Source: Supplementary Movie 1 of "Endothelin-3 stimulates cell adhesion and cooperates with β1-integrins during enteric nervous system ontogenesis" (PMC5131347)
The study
The authors grow pieces of embryonic mouse and chick midgut on extracellular matrix proteins and film or stain the enteric neural crest cells (ENCCs) that leave the explant, to test whether the secreted factor EDN3 affects their adhesion and shape. They also study mouse mutants for Edn3 and for the β1-integrin gene Itgb1.

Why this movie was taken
It is the treated half of a pair; Movie 2 shows another explant given solvent only. A control mouse midgut explant (E11.5 or E12.5, ENCCs marked by YFP) was cultured overnight on fibronectin, then the medium was changed to one containing EDN3 (100 nM or 1 µM; which is not stated for this movie). Filming began immediately after the change and lasted 30 min, one image every 20 s, 60x oil objective. Single grey phase-contrast panel with no fluorescence; the ENCC was identified by YFP in a separate image. Clock in minutes and seconds; no scale bar in the frames.

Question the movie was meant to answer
What do the protrusions and shape of an ENCC do during the first 30 min in EDN3, and does anything change, and when?

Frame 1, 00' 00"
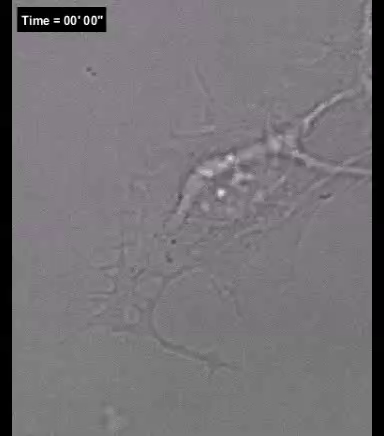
Enteric neural crest cells (ENCCs) are the migratory progenitors of the gut's neurons and glia, and here they have crawled out of a midgut explant overnight onto fibronectin. They move by pushing out actin-driven filopodia and lamellipodia, anchoring them through integrins, including β1 heterodimers that bind fibronectin, and pulling the body forward with actomyosin while older contacts let go. EDN3 signals through EDNRB, a G-protein-coupled receptor on these cells. In other work it keeps progenitors undifferentiated and supports colonisation of the hindgut; this experiment asks whether it also acts within minutes on adhesion and shape.

At medium change the system is well spread and polarised. A thick, phase-bright, probably nucleus-containing body continues into long, thin processes that branch toward its neighbours. At the opposite end, a thin, flat region bristles with short filopodia, and a curved process ends in a small, spiky tip resembling a growth cone. The concave edge between these anchored points suggests membrane under tension. Without the YFP image, I cannot be sure whether the flat region and the body are one ENCC or two overlapping cells; the granular sheet beside the body may be another cell. This is effectively the pre-response baseline, since EDN3 has only just arrived.

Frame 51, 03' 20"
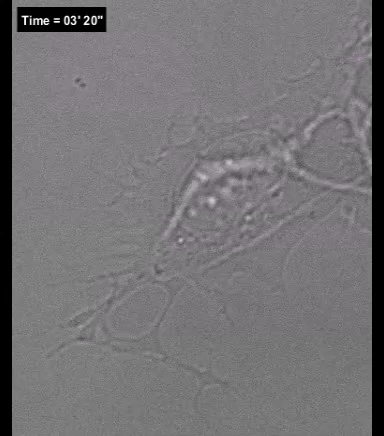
The ENCC is remodelling its front while its body stays anchored. Filopodia on the flat region, fanned out at first, give way within about 80 s to a narrower, forward-pointing process that is still present at 3 min 20 s. Its tip advances even relative to the substrate debris, whereas the granules in the body mostly just follow the field's drift, so the cell is extending rather than migrating.

Behind this tip, small gaps in the flat region merge or widen into one rounded opening bordered by thin struts. Probably the thin lamella withdraws between adhesions while actin-rich struts stay under tension. The curved side process persists, and fine filopodia still flank the body.

The granular sheet now looks continuous with both body and front, so one cell is more likely than I suggested; its oval outline may be the nucleus. EDN3 could be stimulating this extension, but ordinary protrusion turnover would look the same, and there is no pre-treatment footage.

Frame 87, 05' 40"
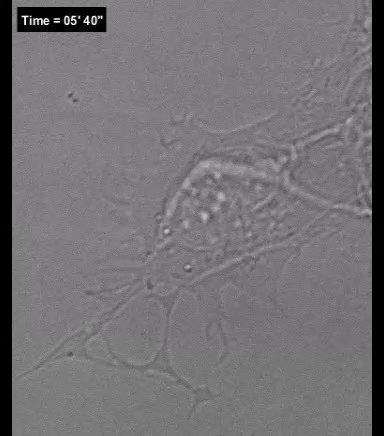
The ENCC is still extending its front without moving its body. The leading process fluctuates, briefly forking at 5 min 20 s, but by 5 min 40 s it is a single fine spike, modestly ahead of its 3 min 20 s position once drift is removed. Behind it, the flat front has resolved into a sharper triangle of struts around the opening, with concave edges meeting at the side process. This fits thin lamella pulled taut between integrin-based adhesions, though adhesions are not visible here.

Elsewhere, one rear branch straightens from an arch at about 4 min 40 s, probably because tension rises or an attachment shifts. Thin membrane along the free flank, opposite the side process, clears to a smooth arc, while a protrusion lengthens from the other side. The body's edge bulges, and a second refractile granule appears near the base of the front at 4 min 40 s and stays there, perhaps delivered by transport or cytoplasmic flow.

So protrusion and withdrawal occur together: local remodelling, not yet a clear shift attributable to EDN3.

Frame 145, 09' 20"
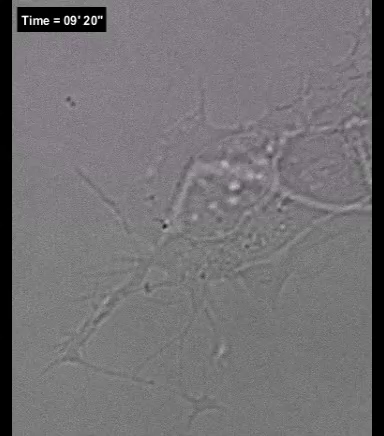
The ENCC is now rearranging its protrusions rather than simply extending its front. Until about 7 min 20 s the triangle of struts holds. By 8 min 40 s the central strut has split from the lower one, and by 9 min 20 s it is drawn out into fine threads; the lower strut still points to the side process but thins to a barely visible stretch before reaching it. The side process's spiky tip stays put, so it is probably still adherent while most of the cytoplasm behind it withdraws, leaving retraction-fibre-like threads. The leading spike also shortens, ending its earlier advance, while its shaft thickens.

Meanwhile, a stiff, straight process grows from the neck from about 7 min 20 s and swings outward, probably driven by bundled actin. Along the free flank, opposite the side process, the thin margin stays narrow and ragged with short filopodia, without a sustained overall advance.

The oval and its bright spots shift slightly rearward, while the rear edge between the branches rounds inward. Contraction or nuclear repositioning could explain this. This is faster turnover of existing protrusions, as a spontaneously exploring cell would also show; it does not single out an EDN3 response.

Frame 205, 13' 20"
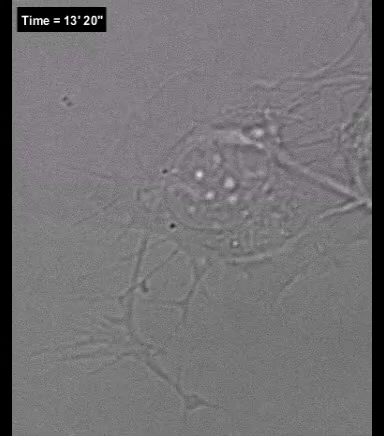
The ENCC starts a broad lamellipodium on its free flank, opposite the side process. Until 9 min 40 s that margin was narrow, ragged and filopodial. From about 10 min 40 s a smooth, curved front can be followed beyond it, and by 13 min 20 s it lies more than a third of a nuclear length outside the old margin. A thin sheet advancing on a broad front suggests branched actin, as in lamellipodia generally, rather than bundled filopodia. The front moves against fixed substrate debris, which a focus change alone would not produce.

The old front reorganises meanwhile. The straight process from the neck is gone by 10 min. The leading spike splays into a fan of filopodia, fullest near 12 min, which thins to fewer, longer ones. The shaft slims and its branch point is drawn toward the side process, whose tip stays put. The lower strut thickens into a continuous link to that tip, and the central threads shorten to a forked stub.

At the rear, the thick upper branch gives way to fine fibres and the rounded edge straightens into a taut diagonal border.

A lamellipodium starting after some 10 min fits an EDN3 response; in other work EDN3 acutely raises ENCC calcium activity and contractility (PMC12876838). One cell cannot prove the cause.

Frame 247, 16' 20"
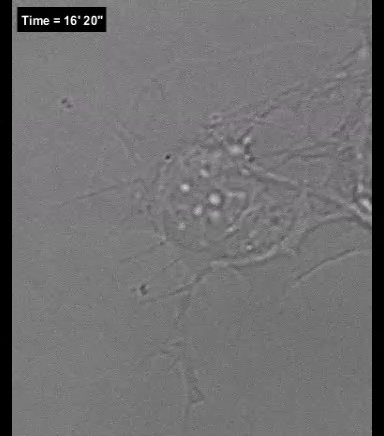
The ENCC keeps pushing out its new lamellipodium while it dismantles the old leading shaft. The sheet's faint front moves out by roughly another tenth of a nuclear length, and straight filopodia from the body's front edge lie across or within the sheet, so the growing side is now the free flank.

By 14 min the shaft is barely traceable back to the body, and its branch point has been pulled sideways to meet the forked stub, which now links body and side process. The fan then thins, leaving by 14 min 40 s essentially one narrow process with short side filopodia. The side tip hardly moves, suggesting that it remains adherent while the shaft's contacts let go and tension passes to the stub.

For the first time the body appears to creep forward: its bright spots and front edge shift about a sixth of a nuclear length away from the neighbouring cell, while substrate debris stays fixed. The rear process slims as if stretched, so actomyosin pulling against the remaining contacts is likely.

The side process also fades, partly perhaps from focus. Protrusion is being reallocated from a spike and its filopodia to a broad sheet, a candidate EDN3 effect rather than a general loss of branches.

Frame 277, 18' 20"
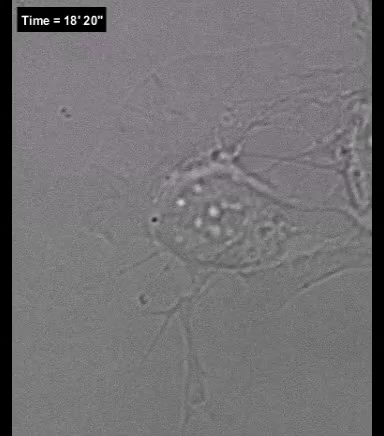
The ENCC goes on widening its lamellipodium while the thick body behind it becomes sharply bounded. The thin front on the free flank keeps moving slowly outward, so the cell as a whole is still spreading; the forward creep of the nuclear region barely continues.

From about 16 min 40 s the body's margin on that flank draws into a thick ridge, running smoothly by 18 min 20 s from the front to the upper rear process. It lies well inside the lamellipodium's front, so it marks where the thick part of the cell ends rather than the cell's edge. A contractile actomyosin cortex could raise such a ridge, although a focus shift probably sharpens it.

The two rear processes change differently: the upper one thins toward its far end, while from 17 min 40 s the curved lower edge splays into a broader, flatter sheet. Cytoplasm may be redistributing as tension on that edge falls. Fine threads still link the body to its neighbour, whose margin edges closer.

The long front filopodium is gone by 17 min. The side process loses its mid-shaft filopodia but sprouts a long new one near its base by 18 min. Filopodia come and go, whereas the sheet persists, which is the more distinctive change since EDN3 arrived.

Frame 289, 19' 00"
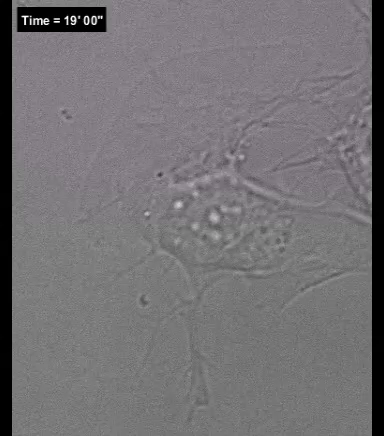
The ENCC reworks its contacts and the membrane over its body while its lamellipodium stays extended. At 18 min 40 s a thread spans the gap to the neighbour with a bend, as if slack. By 19 min it can no longer be followed to the body, and a tapered process from the neighbour appears to stop short. The contact may have let go, or the thread may simply have left focus. The thick rear process persists, so the two cells may still be joined there.

The front half of the ridge drops inward and breaks up, with irregular, ruffle-like membrane outside it, so the sharp body outline of 18 min 20 s was transient, or partly focus. Farther out, the thin front on the free flank remains traceable as a long, nearly straight border, showing that the sheet outlasts these changes in the thick body.

Toward the side process, a smooth concave edge forms as the process's base shifts rearward; its tip barely moves, consistent with a taut, anchored process. Its long basal filopodium fades, while another appears at the body's front. Filopodia turn over without rounding of the cell, against a lamellipodium that has now lasted more than 8 min.

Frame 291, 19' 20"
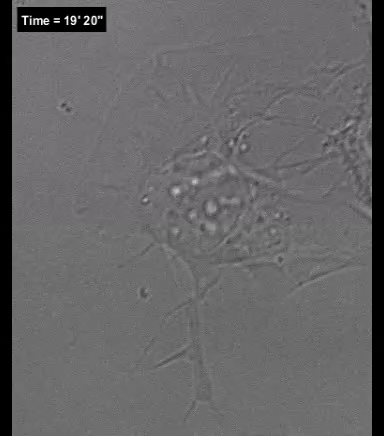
The ENCC shows no clear large-scale change in these 20 s. The focal plane has shifted, probably toward the substrate, since body granules gain rings while thin processes sharpen, so most apparent gains and losses need caution.

The same shift makes the lamellipodium's front, a long faint border far beyond the body, easier to trace. It has been advancing since about 10 min 40 s, so it is the edge of a very thin sheet that the cell has built, and the compact body is only the thick part of a much broader cell. A fixed set of retraction fibres would not move outward like this.

The neighbour's tapered process now reaches almost to the base of the thick rear process, so a thread out of focus is the better explanation for the gap at 19 min. The middle of that rear process fades, perhaps because it arches above the substrate; this alone does not show a break.

The side process keeps its anchored tip and shows a straight mid-shaft filopodium, either newly extended or newly in focus. The cell thus keeps a lamellipodium on one flank and an anchored process on the other.

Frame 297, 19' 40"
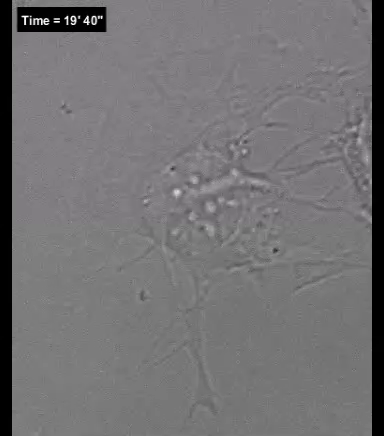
The ENCC stays anchored and keeps its overall shape in these 20 s, while its rear contacts with the neighbour come back into clear view. Focus has changed again and the lamellipodium's front is fainter, but it is still detectable close to where it was; the dimming is optical and the sheet has not collapsed.

The thick rear process can now be traced toward a fan of the neighbour's threads, including an oblique one that was faint before, although phase contrast cannot show whether the membranes touch or simply overlap. A bright ridge across the body now appears continuous with this process, perhaps a fold under tension or a raised part of the cell. It runs through the region of the probable nucleus, between bright spots that lay on the same side of it a minute earlier.

The side process's tip holds its place but now shows a concave edge between two short prongs, consistent with membrane stretched between adhesions. The filopodium crossing its upper shaft is much reduced, probably partly by retraction, while those at the body's front persist. The persistence of the thin sheet through these small changes is what would be expected of sustained lamellipodial growth.

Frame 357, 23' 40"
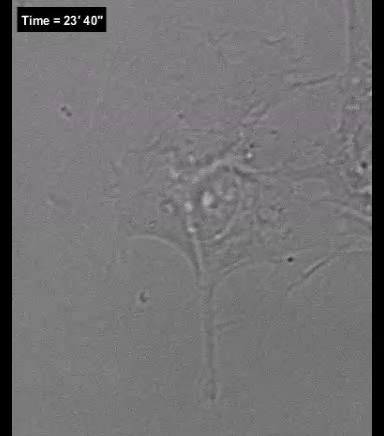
The ENCC strips the side process down to a single taut cable while its lamellipodium goes on growing on the opposite flank. The sheet's front is faint but moves farther out, and the nuclear region starts to follow: its bright spots shift away from the side process by about a fifth of a nuclear length, mainly between 20 min 20 s and 22 min. The ridge now separates them into two groups. They had kept a similar spacing for many minutes, so they are probably nuclear bodies, and the ridge may press a fold across the nucleus, though focus also changes.

The side process's tip keeps its two prongs until 20 min 20 s, rounds into a small knob by 21 min, then draws back slightly against fixed substrate debris, so some of its adhesions have probably let go. The long mid-shaft filopodium folds toward the shaft and is lost by 22 min 20 s, although a short one appears on the opposite side by the end.

The process's base shifts rearward as the front filopodia disappear, and smooth concave edges form on both sides. Actomyosin tension between remaining adhesions would shape membrane this way.

The cell is turning from a filopodial shape with a side process into one organised around its lamellipodium, compatible with an EDN3 response but not proof of one.

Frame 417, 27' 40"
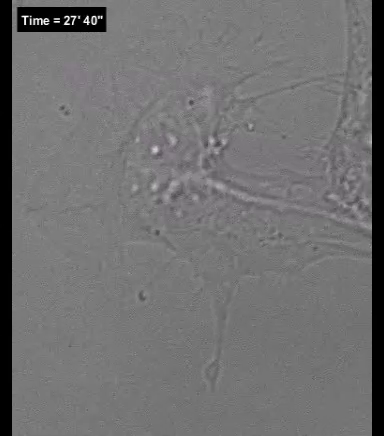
The ENCC now moves its nucleus toward its lamellipodium, the clearest body translocation so far. The bright nuclear spots advance by nearly a third of a nuclear length, most of it in the minute after 23 min 40 s, obliquely away from both the neighbour and the side process, while substrate debris stays fixed. The sheet's front can be followed outward until at least 25 min, then becomes too faint. A second, smooth curved border closer to the body also moves out and is probably where thick cytoplasm fills in behind that front.

The rear corner follows, and the process to the neighbour straightens into a thick, bright cable, probably stretched by actomyosin pulling against a persistent rear attachment. Above it, the rear edge hollows into a smooth bay from 25 min, with granules crowded at its inner end.

The side process is being demoted. Its cord into the body tilts as the body leaves and is barely traceable by 27 min, though focus may contribute. Its tip briefly sprouts filopodia at 25 min 40 s, then becomes a knob and draws back slightly, so its grip is probably weakening.

Lamellipodium first, nucleus later is the order expected of a cell repolarising to migrate. Whether EDN3 set the direction or only favoured the sheet cannot be told here.

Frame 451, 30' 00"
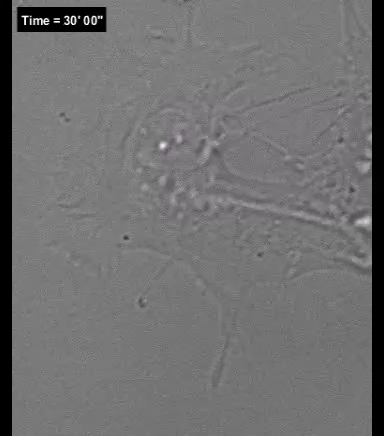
The ENCC slows and ends the film broadly spread between its remaining attachments. Relative to substrate debris, its bright nuclear spots still drift slightly away from the side process and slip back by less than a tenth of a nuclear length toward the neighbour, perhaps by elastic recoil toward the rear attachment. The thick rear process swings to a shallower angle and thins, but persists.

The neighbour now supplies most of the movement: from about 28 min 20 s its granular margin pushes into the gap, and by 30 min it meets a beaded thread from the ENCC's rear, nearly enclosing the bay. Membrane contact is unproven.

A smooth concave edge now runs from the far lamella into the side process, so that process is still a corner of the cell although its internal cord has gone. Its tip draws back slightly and loses its knob, while a fine filopodium or retraction fibre extends from the edge.

Over 30 min, the many-filopodia front and ragged flank gave way to a broad lamellipodium on the free flank and smooth, tensioned edges elsewhere, without sustained rounding. The steady growth of that sheet from about 10 min is the feature to compare with solvent-treated cells.

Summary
Enteric neural crest cells (ENCCs) explore fibronectin with actin-driven filopodia and lamellipodia, grip it largely through integrins, and balance actomyosin tension between contacts. For the first 10 min in EDN3, one probable ENCC extended and then shortened a leading process, reduced its flat front to struts and threads, and kept a narrow, ragged, filopodial margin on its free flank. The main change then began: from about 10 min 40 s a thin, smooth lamellipodium could be followed on that flank, opposite the side process, and its front advanced steadily, by about half to two-thirds of a nuclear length, until at least 25 min. Meanwhile the old front splayed into a filopodial fan near 12 min and was dismantled from about 14 min, and the side process became a bare cable that began to draw back after 21 min. The nuclear region followed late, shifting at 20–22 min and again mainly at 23 min 40 s–24 min 40 s toward the lamellipodium, trailing a thick process to the neighbour, before slowing and slipping back slightly toward that neighbour by 30 min. The cell therefore probably repolarised, moving protrusion from filopodia and a spike to one broad sheet.

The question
The movie answers what changes and when, but not the cause. 0 min and 9 min 20 s show a filopodial cell with a ragged flank; 13 min 20 s shows the lamellipodium's front more than a third of a nuclear length beyond the old margin; 19 min 20 s shows it as a long border far outside the thick body; 27 min 40 s shows the nucleus displaced toward it. Filopodia turn over throughout, so the distinctive change is sustained lamellipodial growth from about 10 min. The cell neither rounds up nor detaches. In the solvent movie, thin margins are also present, but the free edges examined from 6 min on stay ragged, fluctuate and do not keep advancing. That supports an EDN3 effect, but it is one cell against one, without pre-treatment footage and with changing focus.

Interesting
1. Steady lamellipodial growth begins about 10 min after EDN3. The timing and advance are fairly certain; the cause is not. A delay of minutes could fit signalling to actin and adhesion; other work finds that EDN3 acutely raises ENCC calcium activity and contractility (PMC12876838). Film many cells before and after EDN3, with or without an EDNRB blocker, and with β1-integrin or Arp2/3 blocked.

2. The lamellipodium comes first, and the nucleus follows some 10 min later while the leading shaft collapses and the side process weakens. The order is clear; competition between adhesions for tension is speculative. Image paxillin and active β1-integrin, use traction-force microscopy, and cut single processes by laser.

3. A bright ridge continuous with the rear process crosses the probable nucleus from about 19 min 40 s, and a thick process still extends toward the neighbour as the body leaves. A tension cable might fold the nucleus and restrain dispersal; confidence is low, and membrane contact is unproven. Use nuclear and membrane labels, N-cadherin staining and isolated cells.

